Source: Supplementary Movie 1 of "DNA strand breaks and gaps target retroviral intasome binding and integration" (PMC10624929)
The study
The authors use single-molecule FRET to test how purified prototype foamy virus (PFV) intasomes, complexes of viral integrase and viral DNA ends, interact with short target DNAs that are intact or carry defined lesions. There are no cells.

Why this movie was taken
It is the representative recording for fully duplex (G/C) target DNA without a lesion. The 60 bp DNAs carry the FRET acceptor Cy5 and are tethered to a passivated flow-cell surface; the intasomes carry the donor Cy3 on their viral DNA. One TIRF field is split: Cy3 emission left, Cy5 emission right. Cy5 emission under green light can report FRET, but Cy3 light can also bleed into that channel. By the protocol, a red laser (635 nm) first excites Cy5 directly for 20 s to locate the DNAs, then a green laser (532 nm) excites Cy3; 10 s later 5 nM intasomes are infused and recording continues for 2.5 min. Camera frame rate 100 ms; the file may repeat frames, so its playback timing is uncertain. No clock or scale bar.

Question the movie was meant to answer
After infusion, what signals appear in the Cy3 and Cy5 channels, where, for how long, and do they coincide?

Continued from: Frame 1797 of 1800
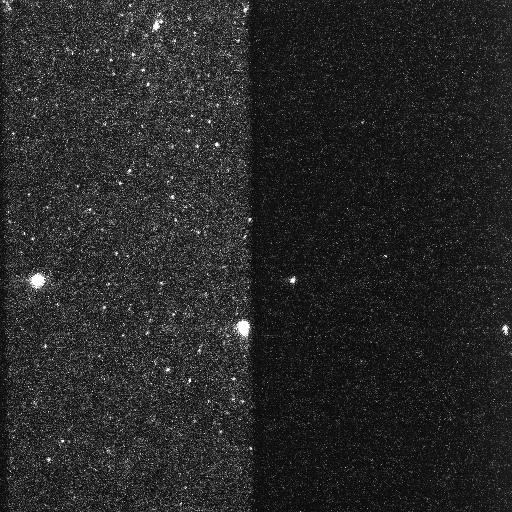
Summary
Purified PFV intasomes search target DNA and, on a favourable site, bend it and join viral ends to it. Here the targets are intact, surface-tethered 60 bp duplexes. Times assume 100 ms per frame; the images measured were 0.3 s apart.

From 0 to about 19 s, direct red excitation shows about 1,100 Cy5-labelled DNAs. At the switch to green light they go dark together, because no donor is near enough to excite Cy5. A few dozen Cy3-channel spots, probably impurities, precede infusion. At about 30 s Cy3 haze, then streaks, mark intasome delivery, and by about 35 s the flow has largely slowed. Until 180 s, very bright Cy3 particles, probably multi-dye aggregates, drift in and out of the TIRF layer; one sticks for about 27 s, then leaves. Between 56 s and the end, six mapped DNAs show Cy3 and Cy5 together, for about 1 to 16 s at a time. Intact DNA thus captures intasomes rarely and lets them go. Red light is not seen again, so late DNA survival is inferred.

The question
Infusion brings Cy3 streaks (frames 304–346), then compact particles that mostly move or disappear within seconds. Their Cy5-channel partners keep a nearly constant offset and fade with them, so they are bleed-through.

A few dim, stationary Cy3 spots behave differently: Cy5 appears at the same place, on a DNA mapped under red light, far brighter than bleed-through. Two DNAs show strong transfer (562–724, 1438–1447, 1603–1624 and from 1783 on one; 607–643 on the other). Four show weaker transfer (973–991, 1345–1471, 1492–1531, 1747–1762). In most, both dyes switch on and off together. These are best read as FRET from transiently held intasomes. Most other fixed Cy3 spots have no Cy5 partner.

The movie therefore answers the question: coincident signals occur, but on well under 1% of the DNAs and for seconds. In the companion movie of DNA with a 1-nt gap, the same measurement finds over 1,000 such episodes on about 500 DNAs. Encounters shorter than about 1 s, and binding too far from Cy5, could be missed here.

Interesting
First, one DNA gives four of the nine main episodes. Chance alone should rarely pick one target among 1,100 so often. It may carry a hidden nick or gap, be two unresolved molecules, or rebind one intasome. Confidence in the repeat is high, in its cause low. Ligating or repairing the duplex before imaging would test the first idea. In earlier work on long DNA, intasomes stayed about 2 s while searching (PMC4848512); most episodes here are of that order, but two exceed 10 s.

Second, the bright particles suggest that intasomes clump, which would lower the effective concentration of single complexes. PFV intasomes are known to aggregate, less so in high salt or protocatechuic acid (PMC6333793). I am fairly confident they carry many dyes, less sure that they are intasomes throughout; repeating the infusion with those additives would test this.

Third, most new fixed Cy3 spots fall on mapped DNAs only a little more often than chance (at most about 19% against 10%), so adsorption or blinking explains most of them better than binding beyond FRET range. Confidence is moderate. Controls without DNA, and alternating red and green excitation, would decide.

